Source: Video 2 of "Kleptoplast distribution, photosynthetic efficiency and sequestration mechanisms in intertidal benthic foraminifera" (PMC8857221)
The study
The authors compare two shallow-water benthic foraminifera, Haynesina germanica and Elphidium williamsoni, single-celled organisms with a chambered shell (test) that take chloroplasts from diatoms and keep them in their own cytoplasm. They relate feeding behaviour and test shape to where the chloroplasts lie and how well they work.

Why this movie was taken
It is the feeding record for E. williamsoni, collected from a mudflat in Gullmar Fjord, Sweden (Video 1 is the H. germanica counterpart). Live specimens with visible cytoplasm were placed in a sedimentation chamber with artificial seawater and given diatoms from natural microalgal biofilms collected at Bourgneuf Bay, France. Single-panel colour light microscopy on an inverted microscope (×50) with an SLR camera; no stain or fluorescent marker is used. Images were taken every 15 s and animated at 5 images per second; no clock is printed. Scale bar 250 µm.

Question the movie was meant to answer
How does E. williamsoni handle the diatoms it is offered, and at which part of the test, if any, does feeding take place?

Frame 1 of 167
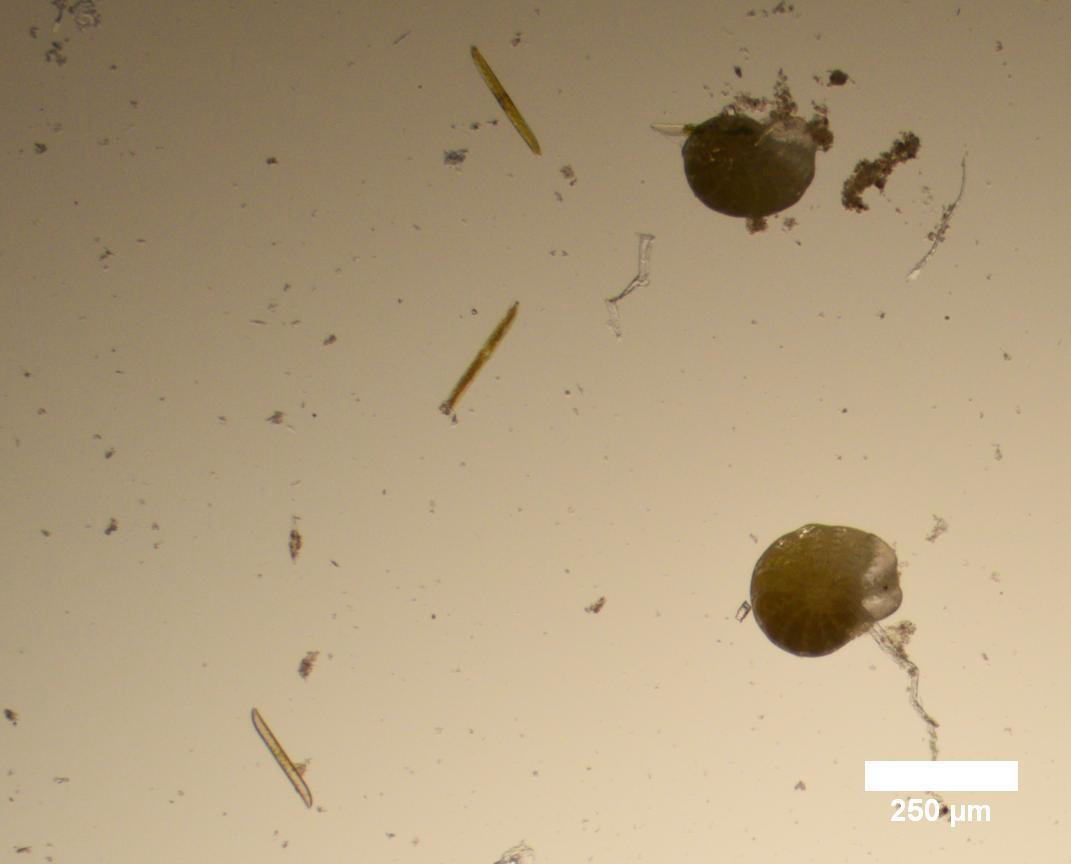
Two *Elphidium williamsoni*, each a single cell in a coiled, chambered calcareous test, share the dish with large pennate diatoms nearly as long as a test is wide. Foraminifera feed through reticulopodia, fine branching pseudopods whose microtubule-based transport carries particles along their surface and also pulls the cell over the substrate. These threads are largely too thin to resolve here, so particle movement will be the main sign of their activity. Kleptoplastic species keep the chloroplasts of their diatom prey, which requires opening or emptying a silica frustule. The movie asks how the cell does this and where on the test.

Both cells already hold abundant pigmented cytoplasm: olive-brown material fills most chambers, consistent with retained diatom plastids, although undigested food could contribute. The youngest, last-built chambers near the aperture are pale, so pigment is sparse or absent there. The upper cell has detritus gathered around its apertural side and an elongated, mostly clear frustule with a greenish end against its margin, possibly a diatom being handled. The lower cell has clear, debris-laden strands beside its last chamber, perhaps agglutinated material or pseudopodial residue. Two free diatoms are richly pigmented and a third is paler. A single frame cannot show whether either cell is feeding.

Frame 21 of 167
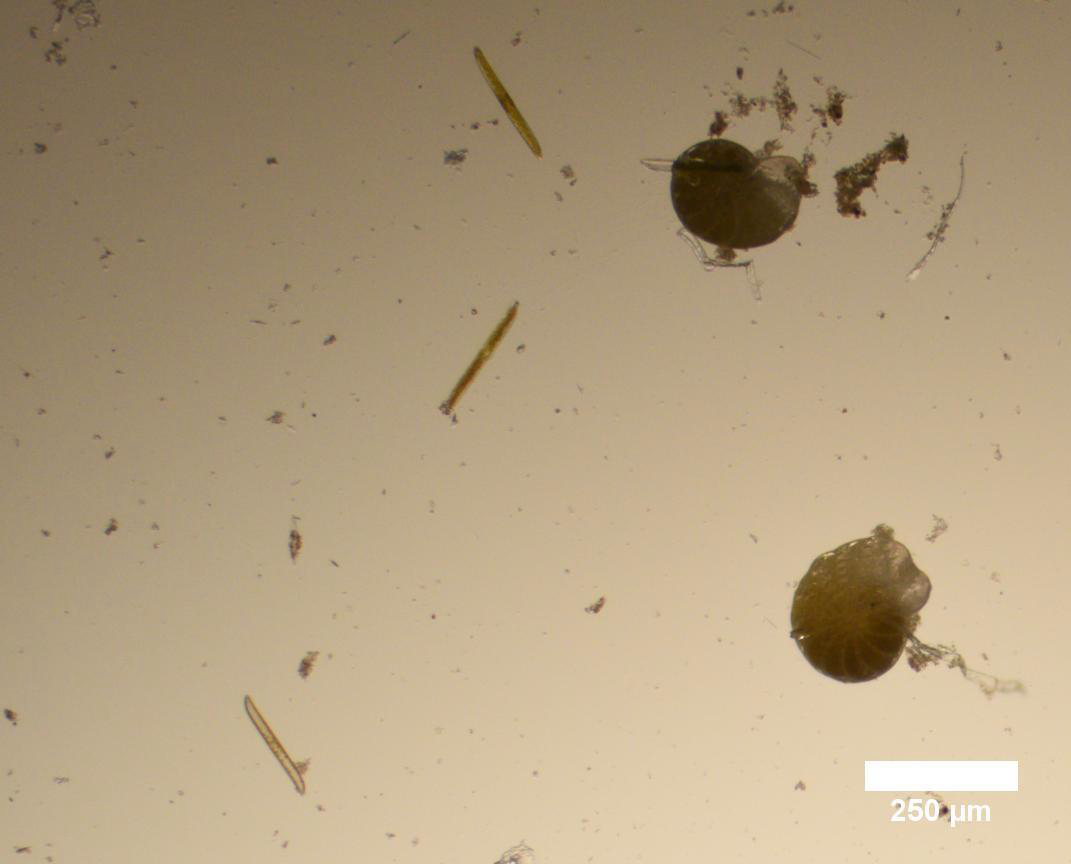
Both cells are working their surroundings with reticulopodia: over these five minutes they shift, rotate and haul loose material toward themselves. The upper cell draws in a clear strand that lay free beside it. The strand stays nearly still at first, then moves about 140 µm in roughly 2.5 minutes, reorients and stops against the test. That speed of about 1 µm/s suits pseudopodial transport, though the threads remain unseen.

The same cell keeps the elongated diatom, which now shows as a dark rod across the test running toward the youngest chambers, with its clear end projecting. Apertural handling is plausible, but neither opening nor emptying of the frustule is visible.

The lower cell creeps one way, then reverses and turns, carrying its attached strand and gaining a debris clump near its young chambers. The "paler" free diatom looked pigmented midway and pale again, so it probably rolled, and its pallor does not indicate that it was emptied.

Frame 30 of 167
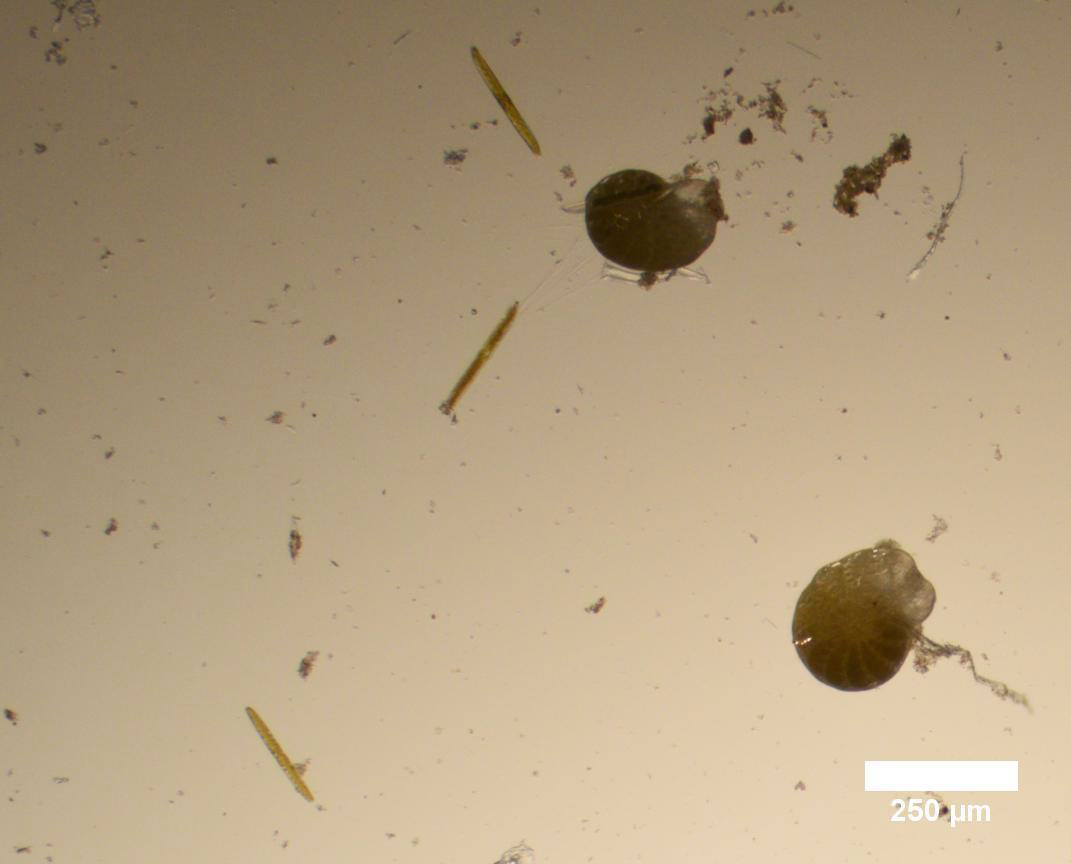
The upper cell is crawling toward a diatom on extended reticulopodia, and some of the threads can now be seen directly. Its test moves about 145 µm in just over two minutes, faster in the second half. A fan of fine, straight strands becomes clearer on its leading side, and several converge on the near end of the middle diatom. That diatom hardly moves, so the cell probably hauls itself along threads anchored to the prey and the glass. Contact or tethering is likely; capture has not happened.

The fan spreads from the side opposite the youngest chambers, so pseudopodia deploy well away from the apertural face, though their exit point is hidden. The cell leaves much detritus behind but keeps the held diatom, with its clear end projecting less, and folds its trailing strands against the test.

The lower cell only shifts slightly. The distant diatom turns fully pigmented again, supporting rolling rather than emptying.

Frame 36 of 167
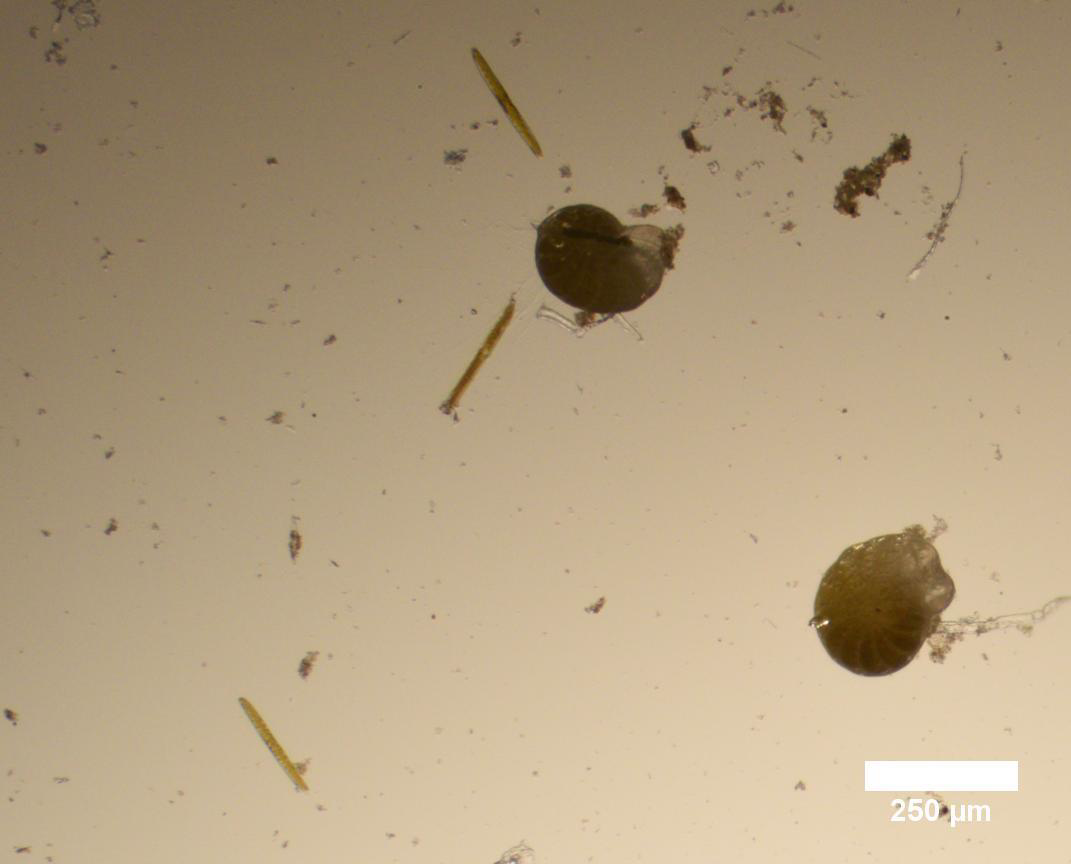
The upper cell keeps hauling itself toward the middle diatom, travelling about 100 µm in 90 s (roughly 1.1 µm/s) and narrowing the gap from about 150 to 50 µm. The prey barely moves, which strengthens the idea that the reticulopodia pull the test along anchored threads. The visible fan shortens as the gap closes, probably because threads are retracted and their cytoplasm recycled.

The test also turns by about 30°. The dark rod turns with it, so the putative held diatom is fixed relative to the test; nothing shows that it has been opened.

The net works behind the cell too. A dark clump follows toward the young chambers at about 1.7 µm/s, faster than the cell, so threads are probably reeling it in. The earlier note that detritus was left behind therefore needs correcting: some remained within the cell's reach.

The lower cell creeps about 45 µm away from the diatoms while its attached strand swings outward and straightens, probably under pseudopodial tension. Neither cell captures new prey.

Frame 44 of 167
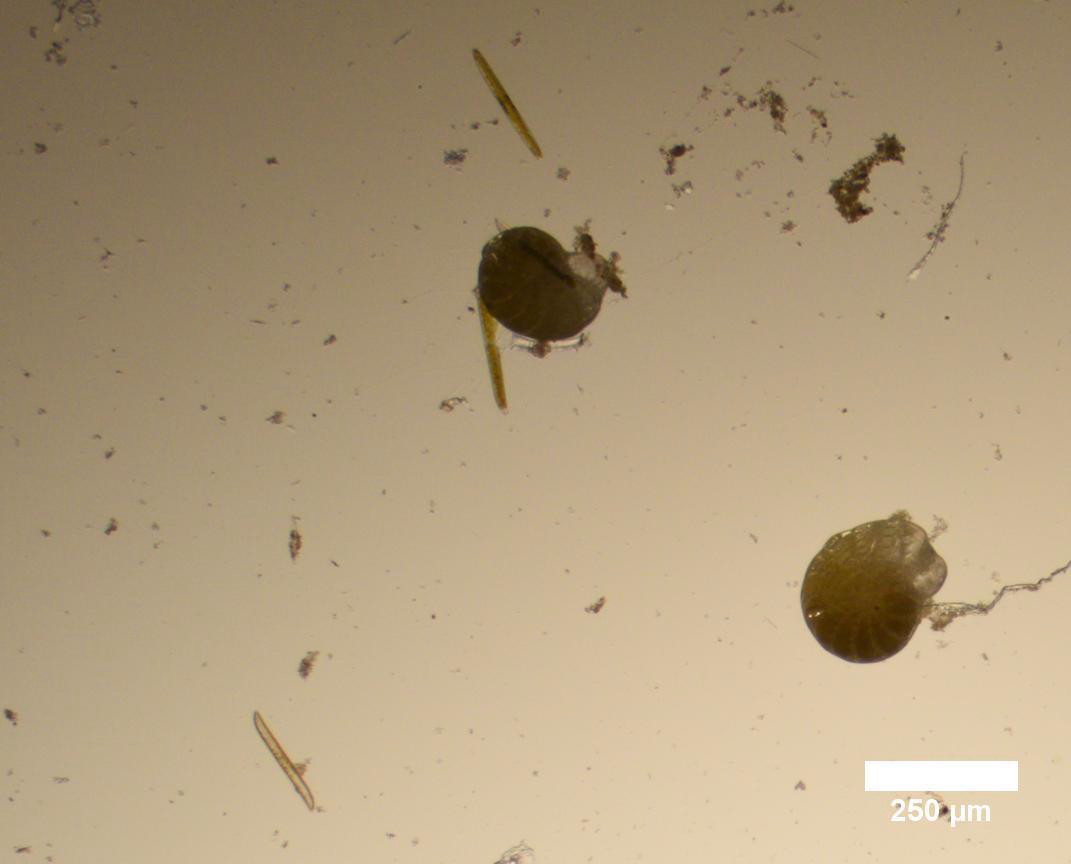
The upper cell reaches the middle diatom and begins to handle it. The test is hauled another ~100 µm in two minutes and touches the prey about halfway through. The diatom then swings by roughly 45° until it lies along the test, with its near end overlapped by the cell, leaving behind the detritus at its far end. It swings opposite to the test's ~25-30° turn, so it is not simply stuck to a rotating shell; reticulopodia are probably pulling on it, although a push from the test may contribute. Contact is on the margin away from the young chambers. The prey stays pigmented, so capture is under way but emptying is not visible.

The trailing clump arrives against the young chambers and the clear strands fold flat against the margin, so the net gathers prey and debris together.

The lower cell creeps only ~30 µm. The distant, untouched diatom pales again as it shifts ~30 µm, mostly lengthwise, so gliding may accompany its rolling.

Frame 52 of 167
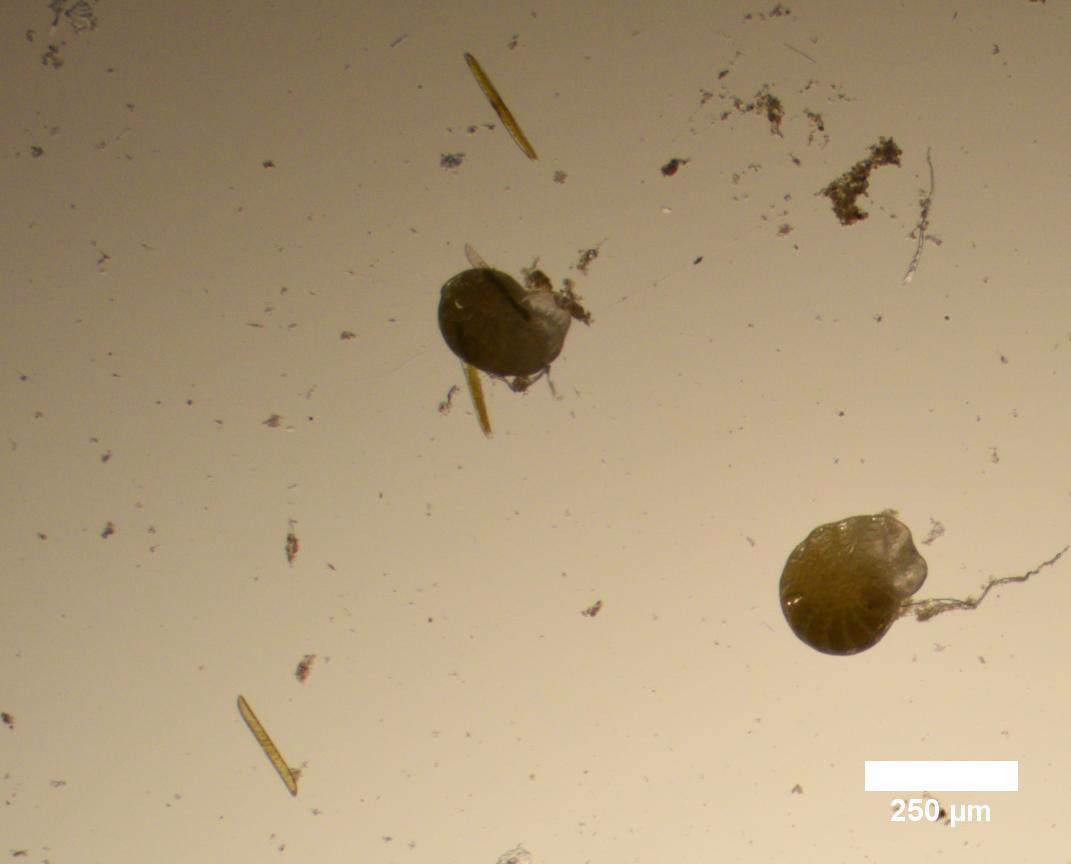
The upper cell is pulling its test over the captured diatom. The test travels ~80 µm in two minutes, while the prey's far end moves only ~45 µm the same way, so the exposed part shortens from ~180 to ~120 µm. Reticulopodia probably grip the frustule and haul test and prey past each other. The exposed part stays pigmented and still lies on the side away from the young chambers; overlap need not mean it has entered the cell.

The earlier held diatom now slips outward, its clear end projecting ~45 µm again as the rod turns slightly. It is therefore not rigidly fixed to the test, as I suggested before. That end was clear from the start, so this does not show emptying.

Toward the young chambers, a pale clump separates from a darker one and comes in at ~1.6 µm/s. A second particle follows along a faint visible thread, direct support for pseudopodial transport.

The lower cell creeps ~30 µm, trailing its strand. The distant diatom regains its pigmented look while moving ~35 µm, mainly lengthwise, fitting gliding with rolling.

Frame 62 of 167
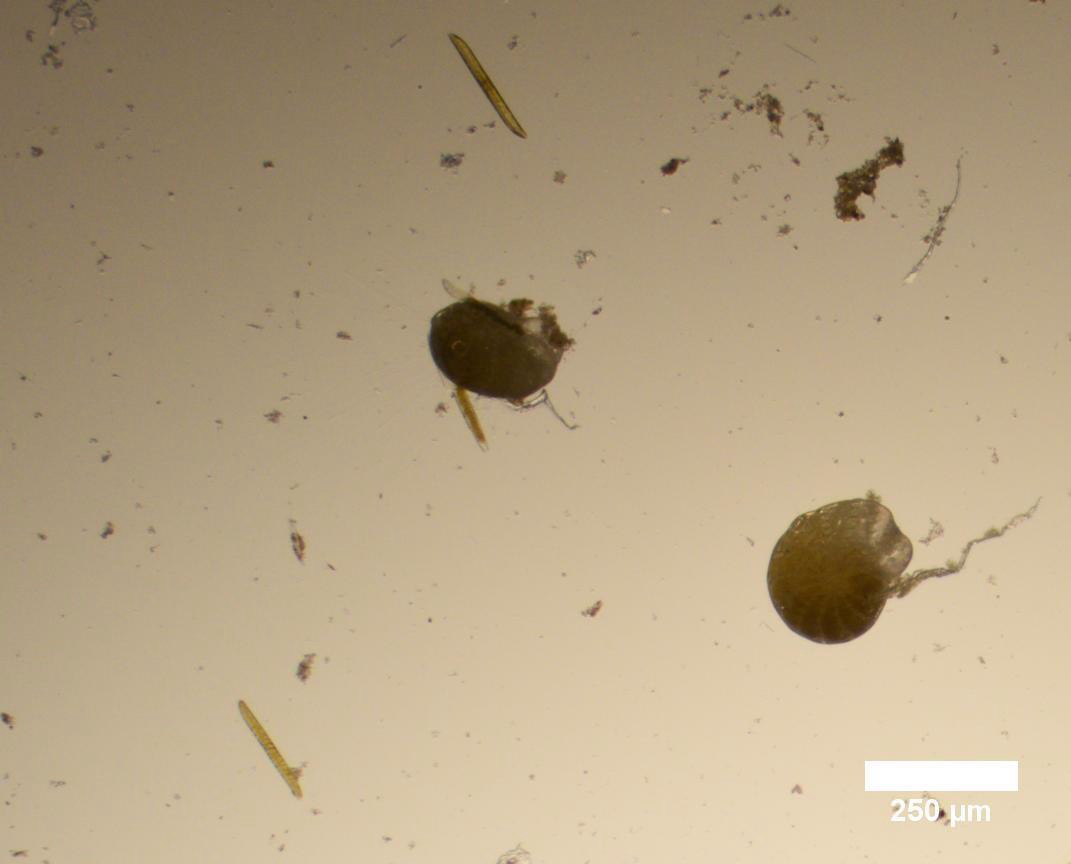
The captured diatom's contents begin to draw back from its outer end while the upper cell works it. The frustule outline stays, but its clear tip lengthens from ~9 to ~18 µm, mostly in the second half, and narrow clear strips appear beside the pigment. The contents may be contracting or starting to leave; a slight roll of the frustule could add to this, and most of the exposed part is still fully pigmented. The test advances ~40 µm in 2.5 minutes while the prey's far end moves ~20 µm the same way, so the exposed length shrinks only slightly, from ~120 to ~110 µm.

The test outline narrows as debris-covered young chambers turn partly out of view, so the cell is probably tipping onto its edge. The older held diatom turns ~20° and now lies along the margin, its clear end still projecting.

A dark particle gives the best view of the net: it travels ~180 µm toward the young chambers, speeding up from ~0.75 to ~2 µm/s along a faint thread, as expected of reticulopodial transport. The pale clump, however, has stalled.

The uppermost free diatom moves ~40 µm lengthwise away from this cell, probably gliding. The lower cell creeps ~30 µm, towing its strand.

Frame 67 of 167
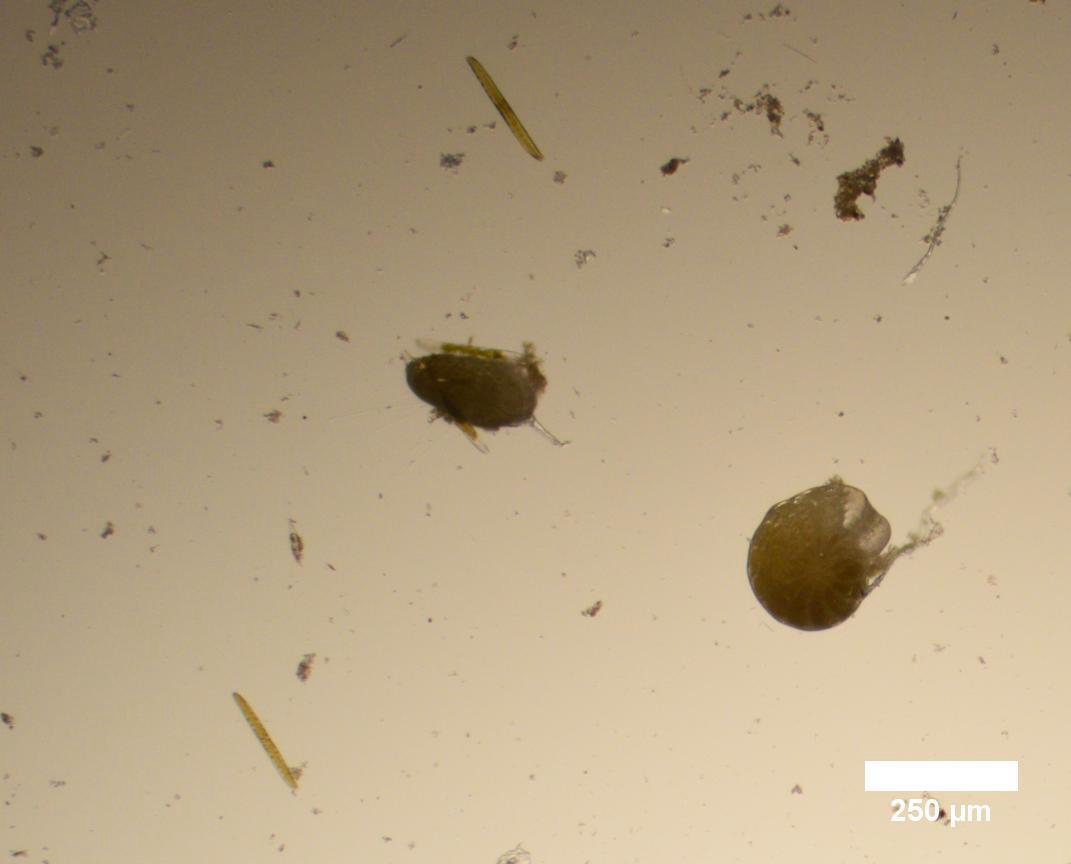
The upper cell rolls further onto its edge and hauls itself over the captured diatom, whose contents have now drawn in from both ends. Its test moves ~70-80 µm in 75 s, mostly in the second half, while the prey's outer tip stays almost still and the exposed length falls from ~110 to ~60 µm, so the prey probably serves as an anchor for reticulopodia. The outer clear tip lengthens to ~30 µm. In the last 30 s the inner end emerges beyond the opposite margin, in line and ~205 µm away, and it is clear although it was pigmented before contact. Between the two ends the pigment forms a rod only ~90 µm long, mostly beneath the test. Loss and contraction of the contents cannot yet be told apart.

The roll also brings the older diatom into side view. It lies outside the test against its face, with green contents and a clear end, so the dark rod was neither inside the shell nor fully emptied. The green, unlike the golden-brown free diatoms, may mean its fucoxanthin-protein complexes are breaking down.

The lower cell creeps faster, ~40 µm, and its strand swings round. The uppermost diatom reverses ~45 µm lengthwise, mostly within 15 s, fitting gliding.

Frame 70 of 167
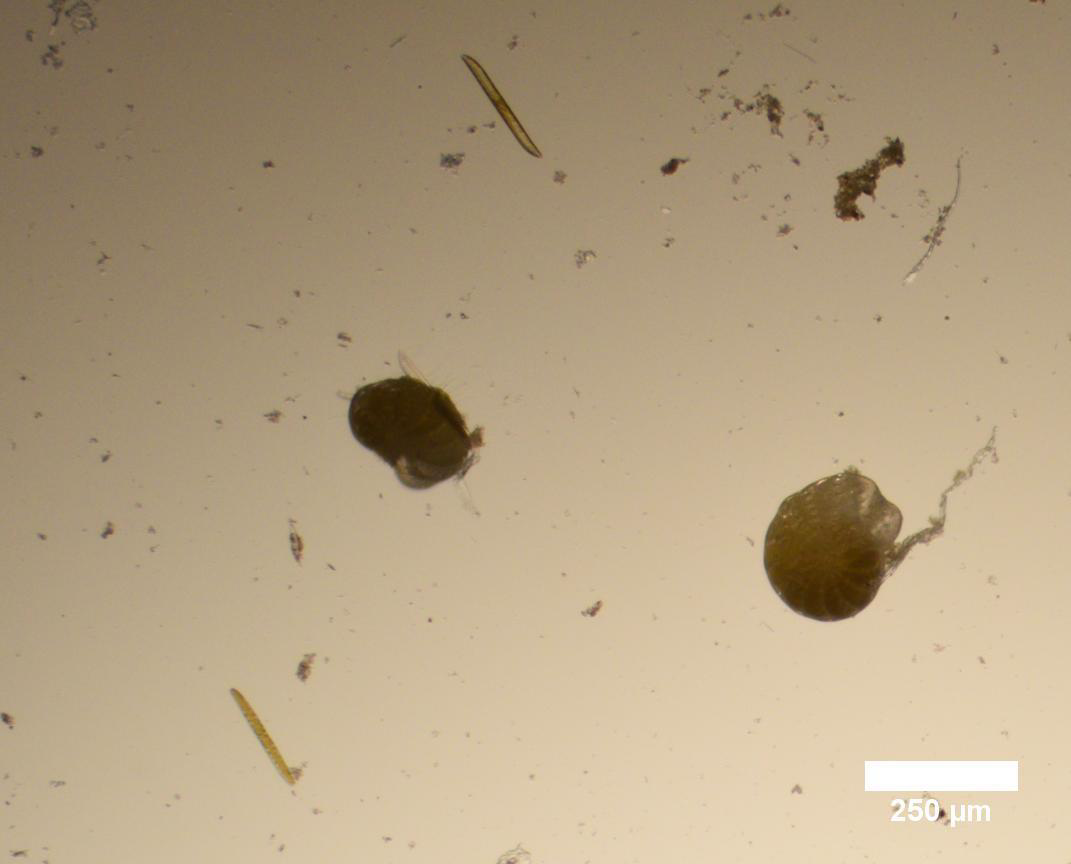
The upper cell now hauls and rolls itself right across the captured diatom, at its fastest pace yet: ~120 µm in 45 s, quickest in the last 15 s. The prey barely moves. It shows as a dark rod in the same place in the dish while the test passes over it, so it has not been swallowed whole and probably lies between shell and glass, held by reticulopodia.

The roll brings the prey out along the opposite margin. Its clear inner end stays in the same place in the dish and lines up with the rod, while the older diatom can be followed separately, riding on the test with its green contents and two clear tips until the last 15 s. The clear end therefore belongs to the captured prey. Pigment fills only the middle ~80 µm of a frustule ~205 µm long, with ~80 µm clear at the inner end and ~40 µm at the outer one. Before contact it filled nearly the whole length, so the contents have been partly withdrawn, or at least strongly contracted, within about seven minutes of contact.

The roll exposes a pale young chamber on another side of the test, so this prey is being handled away from the apertural region. The lower cell creeps ~25 µm with its strand attached.

